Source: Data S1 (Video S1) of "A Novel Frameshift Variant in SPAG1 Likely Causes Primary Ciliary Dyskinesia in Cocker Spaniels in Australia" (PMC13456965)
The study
The authors examine three Cocker Spaniel littermates with chronic rhinitis/bronchitis from the first days of life. Bronchial and nasal mucosal cell samples were examined by high-speed video microscopy and electron microscopy, and genomes of the family were sequenced to look for a genetic cause.

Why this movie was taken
It is one of four high-speed videos of cilia, apparently matching the four panels of Figure S2: a normal reference (A) and the three littermates 80439, 80440 and 80445 (B to D). By order this file should be the normal reference, but its caption gives only a file name, so this is unsure. The species and donor of the reference sample are not stated. Single greyscale panel on a black surround; no fluorescent marker or colour code is described. 152 frames; frame rate and playback speed are not stated and no clock is printed. A 10 µm scale bar is printed in the last frame.

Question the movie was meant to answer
Do the cilia in this sample move, and if so how, how fast and with what coordination?

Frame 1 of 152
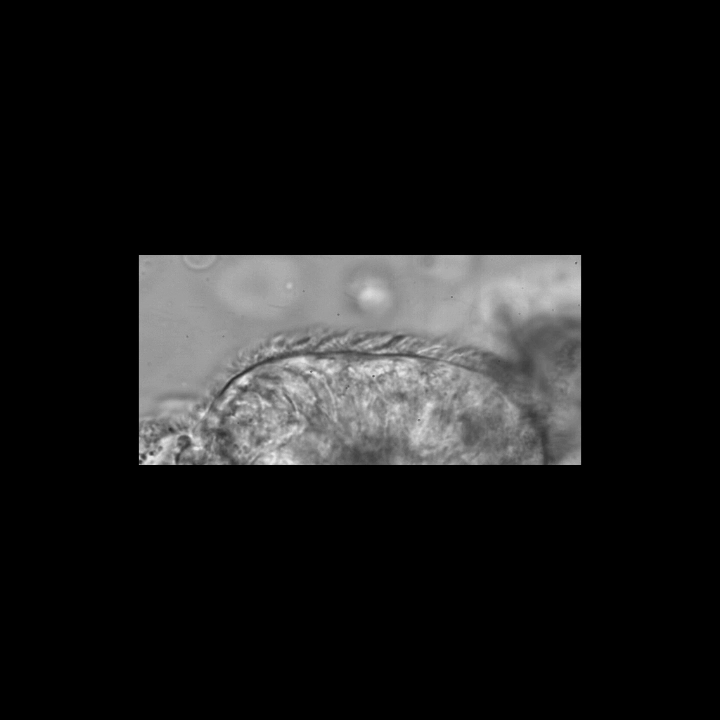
A strip or clump of airway epithelium, brushed or sampled from nose or bronchus, is seen edge-on, its ciliated apical surface bulging into the medium. Multiciliated cells stand side by side beneath a continuous dark apical border, where basal bodies anchor the cilia; the elongated outlines below it are probably the columnar cell bodies.

In healthy airway, each motile cilium bends because axonemal dynein arms, powered by ATP, slide neighbouring doublet microtubules. A stiff forward stroke and a curled recovery stroke, aligned between cells and offset in phase, make metachronal waves that carry mucus. In primary ciliary dyskinesia, faulty axonemal parts can leave cilia immotile, stiff or uncoordinated, so mucus stays and infection follows. The movie tests which of these the sample shows.

At this moment the ciliary coat is dense and nearly continuous over the crown, so these cells have built cilia in number. Many cilia on the crown lean the same way, toward the dark, out-of-focus material at one flank, and are bunched into slanted tufts. That could be a phase of a coordinated beat or simply a resting tilt; a still frame cannot separate them, and even well-formed cilia may be immotile. Beating, its rate and its coordination remain open.

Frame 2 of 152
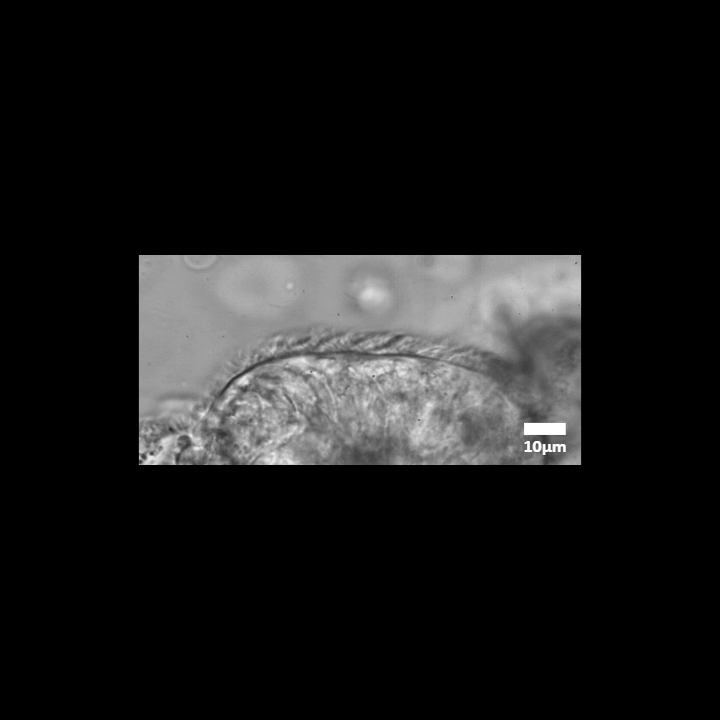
The cilia on the crown may have moved through a small part of a beat, but one frame step cannot establish it. Some slanted tufts there and toward the dark flank differ slightly in outline and contrast, while the apical border and the cell bodies beneath hold their place, so the whole tissue has not shifted. If real, this would fit dynein-driven bending above fixed basal bodies. Flicker or passive swaying in the medium could look the same, and the shared lean toward the flank is unchanged. A high-speed camera samples a beat finely, so so little change between neighbouring frames does not argue for immotility either.

The scale bar now shows that the coat stands about 5 µm above the apical border. Because the cilia lean, their true length is probably somewhat more, within the usual range for airway cilia. These cells therefore appear to have grown cilia of ordinary length; stroke, rate and coordination remain open.

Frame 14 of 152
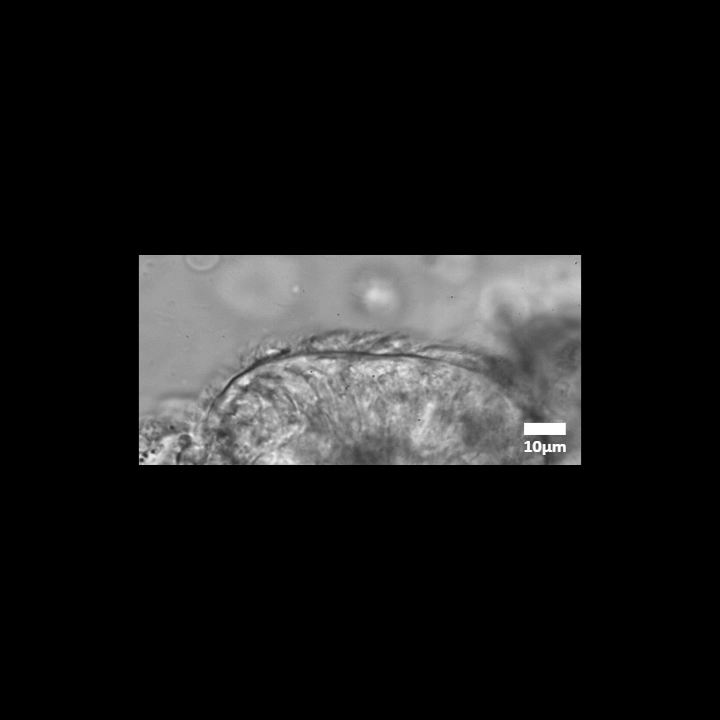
The cilia are moving, and the movement looks active, which strengthens the tentative reading at frame 2. On the crown, the slanted tufts change shape smoothly from frame to frame into lower, arched bundles. On the slope away from the dark flank, cilia that stood as separate points come to lie in a dark bundle close to the apical border. The border and the cells below stay almost fixed, so the bending is in the cilia above their basal bodies. Neighbouring tufts take different shapes at the same time, as expected if dynein-driven beats are offset in phase; passive swaying would more likely tilt them together.

One dark crown bundle also moves nearly 3 µm away from the flank, although its cilia keep their flankward lean. Because basal bodies are fixed, neighbouring shafts have probably entered the same bend in turn, a first hint of a metachronal wave. The low bundles could be the end of an effective stroke or part of a recovery stroke. No tuft clearly completes a cycle, so stroke quality and rate stay open. A small particle in the medium drifts about 1.5 µm toward the dark flank, perhaps carried by the cilia, though bulk flow could do the same.

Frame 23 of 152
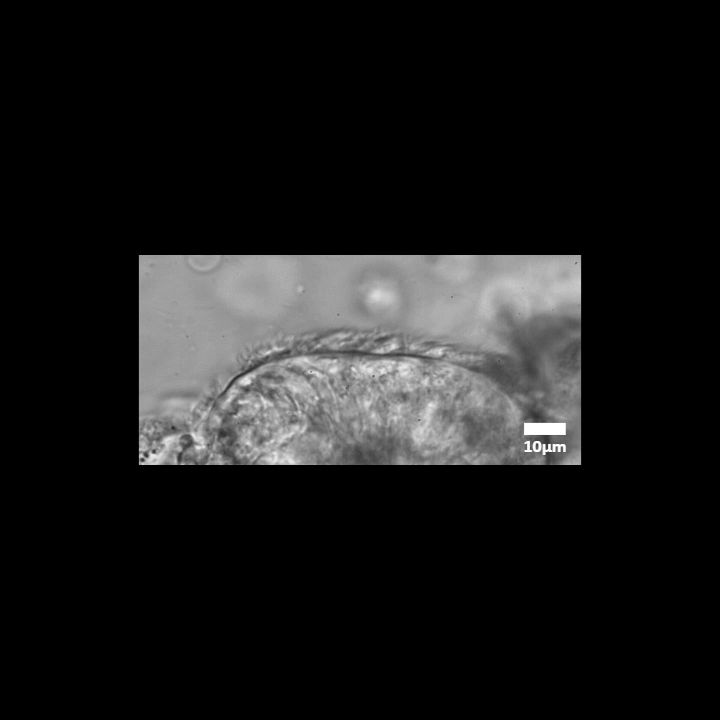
The cilia on the slope away from the dark flank are now rising again, so they have reversed direction. The dark bundle that lay toward the flank against the apical border breaks up gradually, mostly in the second half of this interval, into separate points that stand outward much as they did at the start of the movie. That out-and-back bending over a nearly still border supports dynein-driven beating and makes a one-way sway or a stiff, resting coat unlikely here. This is probably the recovery side of the cycle, with the effective stroke toward the flank, though single shafts cannot be followed.

The lifting reaches the crown end of the bundle last, a hint of phase delay between neighbours. On the crown, two dark bundles about 12 µm apart both creep 1 to 2 µm away from the flank while their cilia keep the flankward lean, so the phase is probably passing from cell to cell in that direction. A suspended particle drifts a further 1 µm or so toward the flank, matching the proposed stroke without excluding bulk flow. Without a frame rate, no frequency follows.

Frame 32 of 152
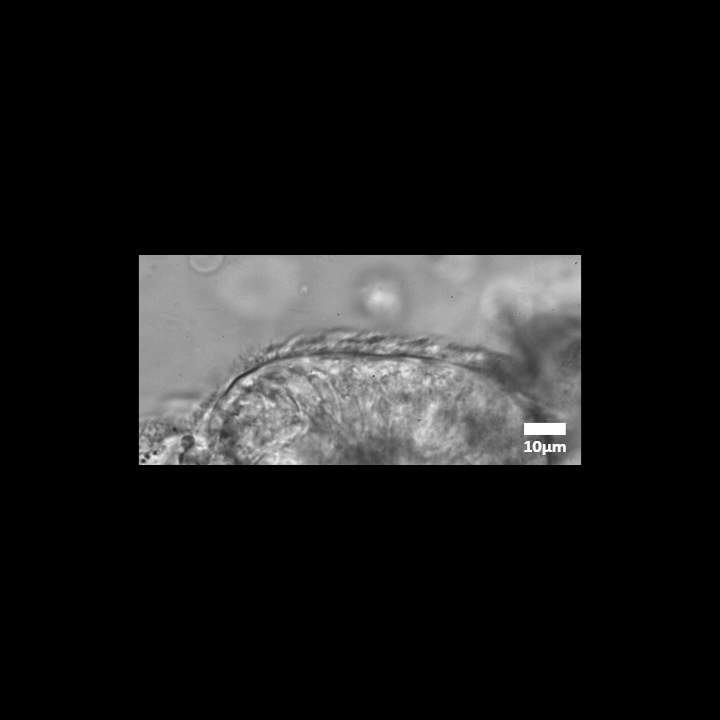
The cilia where the slope meets the crown now carry on the cycle that their slope neighbours began. The last of the dark bundle against the apical border loosens early in the interval. Cilia there then extend into long, smooth arches leaning toward the flank over the shoulder. This is probably the start of another flankward stroke, because an effective stroke is made with the shaft extended.

Farther down the slope, the points that stood outward become shorter and speckled near the border. Those cilia may be bending out of the focal plane, as in a sideways recovery sweep, but defocus could contribute.

Neighbouring regions thus occupy different phases at once. On the crown, the two dark bundles continue away from the flank by about 1 and 2.5 µm, opposite to the lean of their cilia. A crest that keeps moving this way past fixed basal bodies is what a metachronal wave would give.

The border and cell bodies shift flankward together by about 0.4 µm, so part of the particle's further 1 µm drift belongs to the whole field, and the rest still cannot separate ciliary transport from bulk flow.

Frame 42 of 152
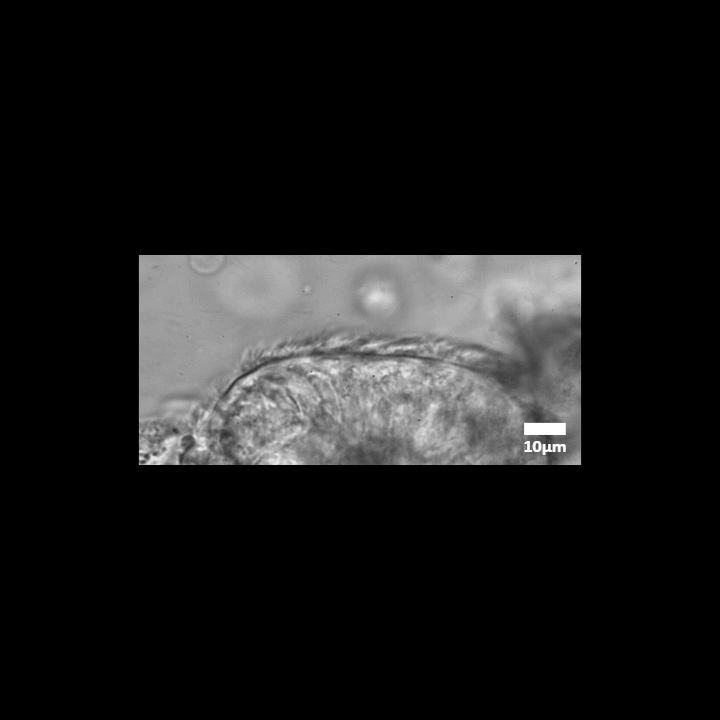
The cilia at neighbouring sites remain at different points of the beat. Where the slope meets the crown, shafts that looked short and speckled re-emerge as a small dark tuft about midway through the interval, then stand as separate points leaning toward the flank. The shortening seen at frame 32 was therefore transient and, with the cell bodies still sharp, fits a bent recovery sweep better than focus drift.

On the near crown, dark material gathers against the border, probably cilia ending their flankward stroke. Nearer the flank, other cilia form long, smooth arches.

The dark crown bundle followed since the start moves another 2 to 3 µm away from the flank, so it has now crossed about 7 µm of epithelium, more than the sway of one tuft whose bases are fixed. This is good evidence for a metachronal wave. If the effective stroke is flankward, the wave runs against it, the antiplectic pattern, which transports fluid best in models of airway cilia [PMC5845650]. Fluid coupling probably staggers dynein activity between cells. A suspended particle continues flankward by a little under 1 µm, consistent with transport but not proof of it.

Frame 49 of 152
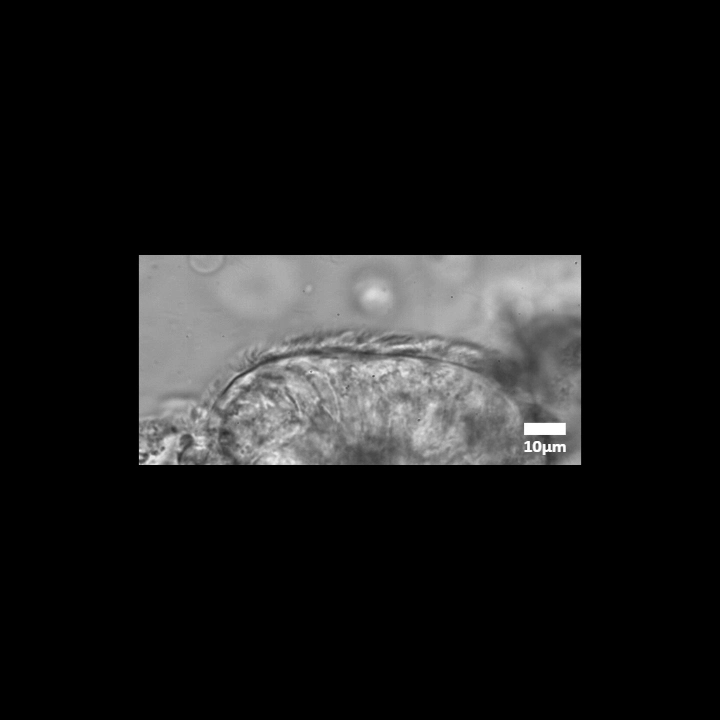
The cilia where the slope meets the crown are in their recovery sweep. Their shafts swing steadily away from the flank over the whole interval, the outermost by about 2 to 3 µm, and by the second half they stand as separate curved shafts bowed away from the flank. The border and cell bodies move the same way by only about 0.4 µm, so the cilia themselves do most of this. The curvature argues against rigid pivoting: dynein-driven sliding is probably being switched along the axoneme, so the lower shaft moves back before the tip. The flankward-leaning points at frame 42 were therefore probably still recovering, rather than beginning a new stroke.

On the near crown, dark low material against the border now reaches farther toward the flank, while tufts above it keep their lean. The dark crown bundle shifts another 1 µm or so away from the flank, continuing its earlier course. A small suspended particle advances about 0.3 µm in the field but about 0.7 µm relative to the cells, which have shifted back, so transport past the tissue has not slowed as much as it seems.

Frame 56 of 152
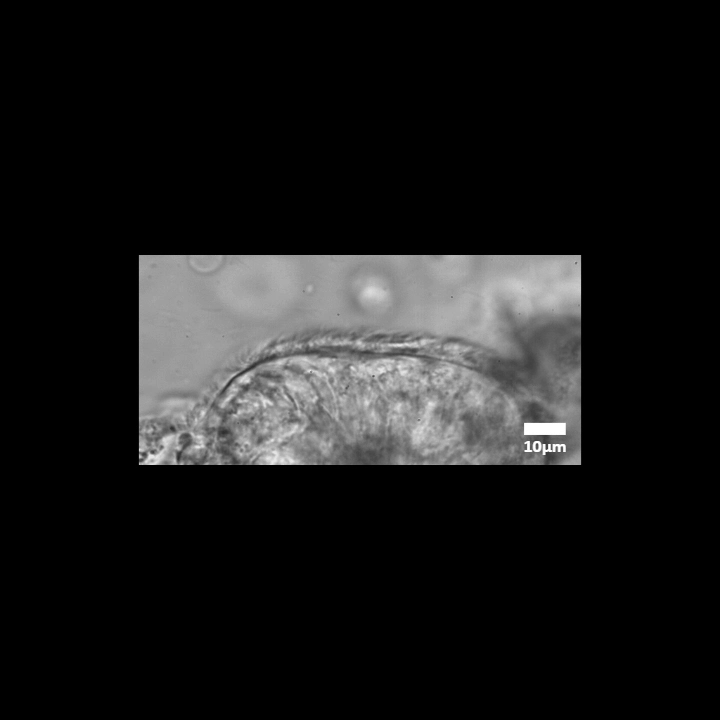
The cilia where the slope meets the crown are probably still in recovery. Their curved shafts swing farther away from the flank early in the interval, then slow, and by its second half only short, faint points remain there, so the shafts are probably bent low or out of the focal plane. A sweep of this kind close to the cell surface would keep the returning cilia from pulling fluid back.

Next to them, on the shoulder, low speckled cilia rise gradually into a fringe of fine, separate shafts leaning flankward. On the near crown, the coarse dark tufts split into finer shafts over a brighter band, while dark low material persists against the border. Cilia that were bunched are probably spreading as their dynein-driven bends fall at slightly different points in the cycle.

The bright gap beneath the arches nearer the flank moves about 1 µm away from the flank, in the same direction as the earlier crown crest. A suspended particle advances flankward by under 0.5 µm, while the whole tissue settles back by about 0.3 µm, so it still gains on the cells.

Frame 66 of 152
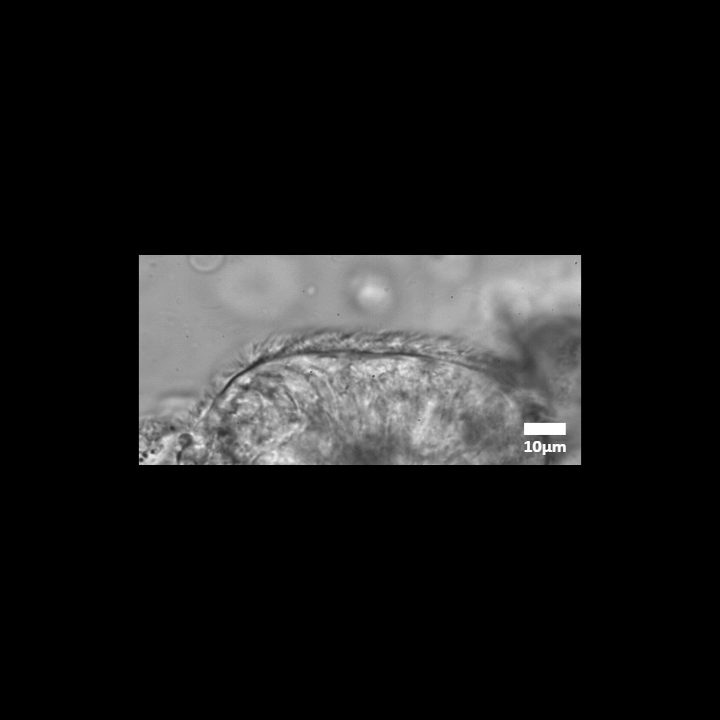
The cilia where the slope meets the crown are probably finishing recovery and being cocked for another stroke. Faint, short points lengthen into separate shafts. Those farther down the slope bow away from the flank, while those nearer the crown first show as long flankward leaning shafts, then stand more upright, so that by the end they spread as a fan over a still border. Neighbours at different points in the bend cycle would give such a fan, as dynein sliding switches sides along each axoneme at slightly different times. The fading at frame 56 fits an out-of-plane recovery sweep, unless different cilia have now come into view.

On the crown, the brighter band beneath the tufts breaks up into fine slanted shafts, and toward the flank the smooth arches roughen into separate points. The bright gaps there keep moving away from the flank by 1 to 3 µm, so the phase still passes along the epithelium in that direction. A suspended particle drifts roughly 0.5 µm flankward, still weak evidence for transport.

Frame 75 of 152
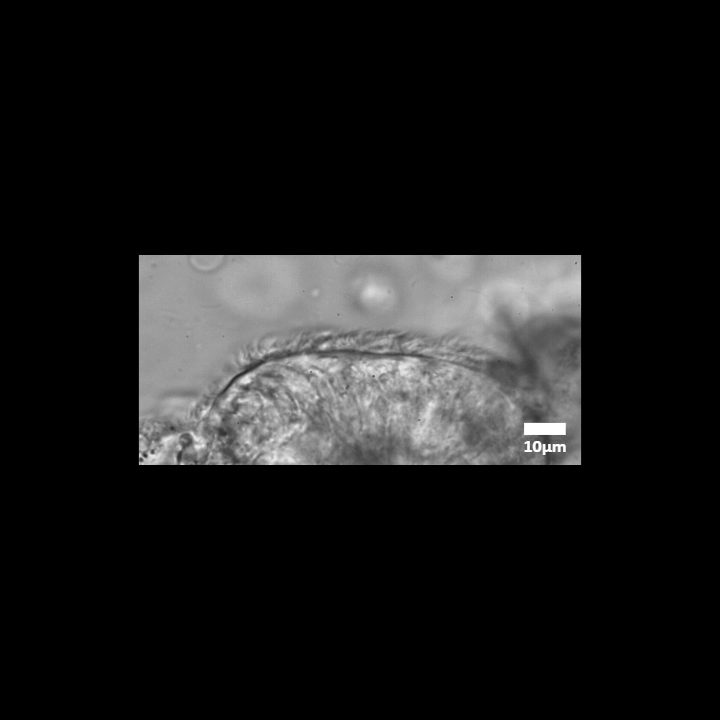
The cilia where the slope meets the crown complete the cocking anticipated at frame 66 and are probably starting another flankward stroke. Around the middle of the interval they stand as separate curved shafts bowed away from the flank. Late on, the bow is lost and the shafts gather into a denser, more upright tuft tilting slightly flankward, while the border below stays almost still.

The outermost shafts last swept flankward at this speed before frame 23, about 55 frames earlier, and swept back around frames 40 to 55. One forward and one return sweep in that span would make a full cycle, and such recurrence favours a rhythmic, dynein-driven beat over irregular twitching, although without a frame rate it gives no frequency. The bowed shafts of frame 49 belong to the return half and do not match the tall, upright tuft here.

On the near crown, the fine shafts regroup into coarser slanted bundles, and a dark one shifts about 2 µm away from the flank, again against the lean of its cilia. A suspended particle drifts steadily flankward by just over 1 µm, faster than recently, so neighbouring cilia or bulk flow could carry it.

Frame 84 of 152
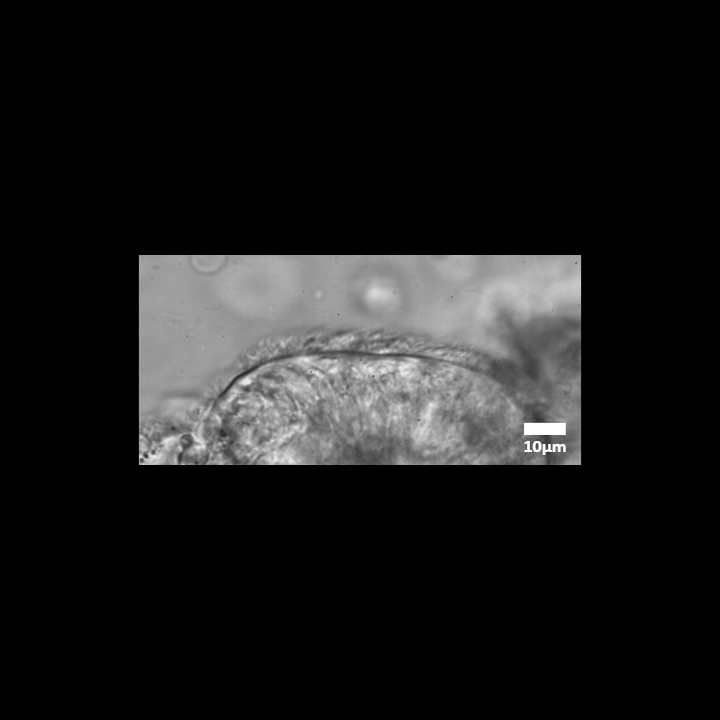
The cilia where the slope meets the crown have probably swung through the flankward stroke begun at frame 75. Their upright, separate shafts tilt progressively toward the flank, and the motion stops around frame 80 to 82. By the end they lie as a paler, speckled fringe, with the slope behind them thinned of visible shafts. Forward bending that begins from a cocked posture and then halts fits one dynein-driven effective stroke. Shafts leaving the focal plane could account for part of the loss.

On the near crown, a bright gap within the coat closes as finer slanted shafts fill it, while a dark bundle beside it shifts about 2 µm away from the flank, probably as neighbouring cilia enter recovery in turn. The crest thus keeps moving against the direction of the stroke.

Particles above the crown drift about 1 µm flankward, while one farther from the epithelium moves roughly half as much. That difference weakly favours ciliary pumping over uniform bulk flow, though their depths are unknown.

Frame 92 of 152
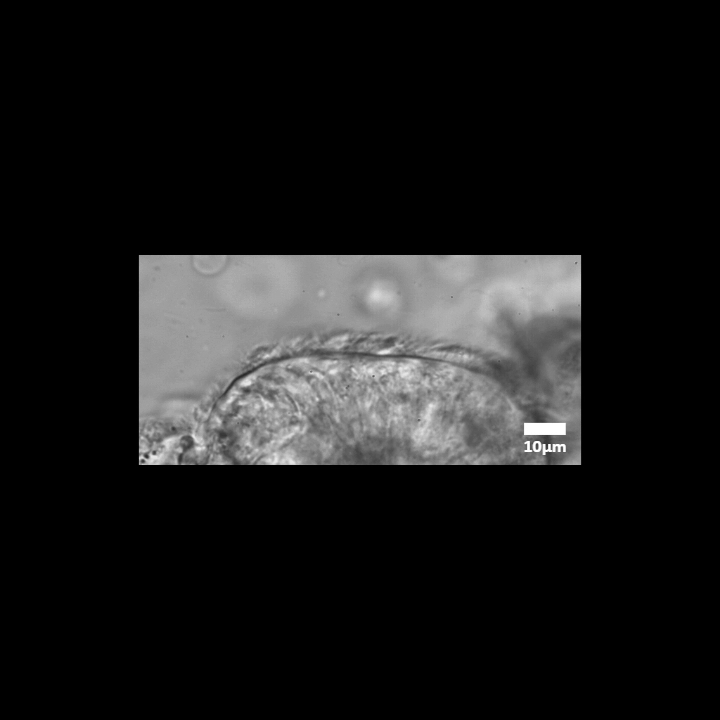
The cilia on the shoulder, just crownward of where the slope meets the crown, have probably begun recovery after their flankward stroke. Their pale, speckled fringe condenses into a dark bundle in the first half of the interval, and this bundle then shifts about 1.5 µm away from the flank over a still apical border. It lies near tip height with paler space beneath, so the shafts are probably curved and overlapping as dynein sliding switches sides, rather than pivoting rigidly. A closely similar dark tuft appeared there around frames 37 to 40, just before that recovery sweep, so the same point in the cycle has probably returned after about 53 frames.

Low on the slope, short curved tufts become distinct, while the stretch between them and the shoulder bundle stays thin. On the crown, a bright gap opens beneath flankward-leaning tufts, and a dark bundle creeps about 1 µm away from the flank. A suspended particle continues flankward by under 1 µm while these shoulder cilia move the opposite way, so they are not directly pushing it.

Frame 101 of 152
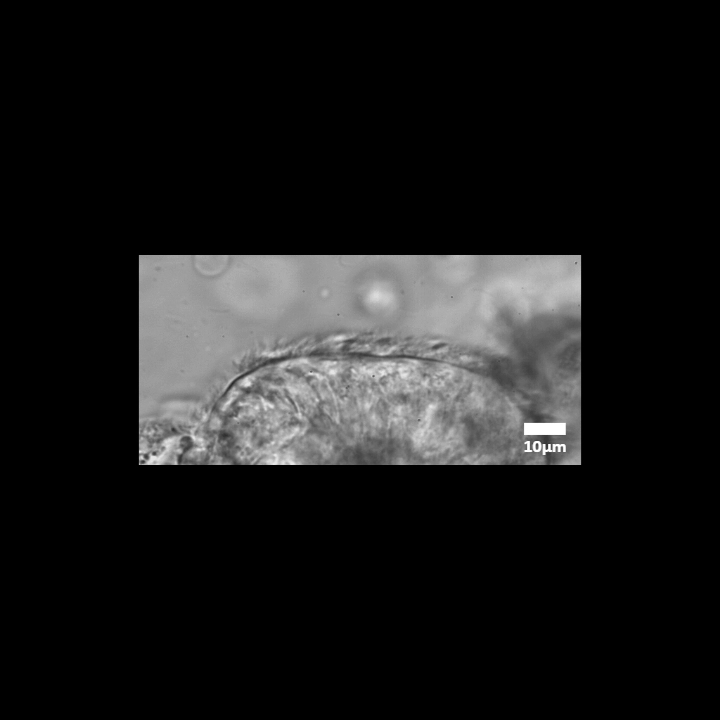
The cilia where the slope meets the crown are probably in recovery again, as expected from the bundle seen at frame 92. That bundle moves away from the flank, then opens midway through the interval into curved shafts bowed outward. The fringe edge has shifted about 3 µm over a still border. By the end, the shafts stand more separately, while those on the shoulder extend into slender points and sweep flankward.

The dark bundle followed by outward-bowed shafts repeats the order seen from frame 37 to 49, a little over 50 frames earlier. That repeat strengthens the case for a regular dynein-driven rhythm. With the shoulder driving forward while the adjacent slope returns, cells less than 10 µm apart are close to half a cycle out of step.

On the crown, the bright gap closes, and a dark bundle forms nearer the flank at tip height and has already moved about 2 µm away from the flank, as crests there did earlier. A suspended particle drifts flankward by under 1 µm, again consistent with transport but not proof of it.

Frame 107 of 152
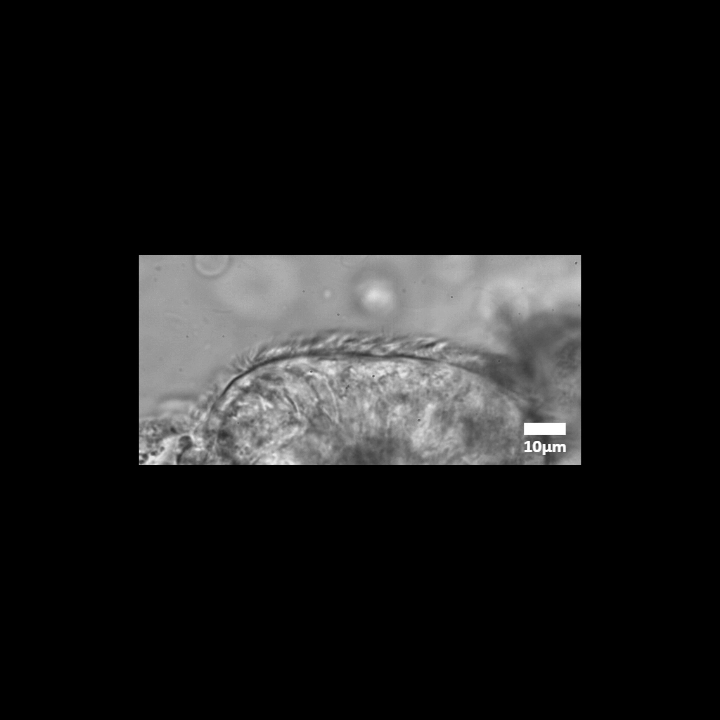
The cilia where the slope meets the crown are still in recovery and drawing back toward a cocked posture, and neighbours on the crown side are probably joining them. The outermost shafts stay bowed away from the flank and edge slightly farther back. Beside them, others separate gradually, mostly in the second half of the interval, into distinct curved shafts above the border. On the shoulder, the slender points meanwhile tilt flankward and merge into a lower, smoother fringe, probably an effective stroke and among the quickest movement in the coat. The two groups therefore lean apart, as expected if dynein-driven sliding is out of step between neighbours.

Crown tufts sharpen into evenly slanted bundles, suggesting shared alignment. The dark one nearest the flank moves almost 3 µm away from the flank, far more than the 0.3 µm by which the whole tissue shifts the same way, so it is a crest passing through successive cilia rather than tissue drift. A suspended particle drifts about 0.7 µm flankward, consistent with transport.

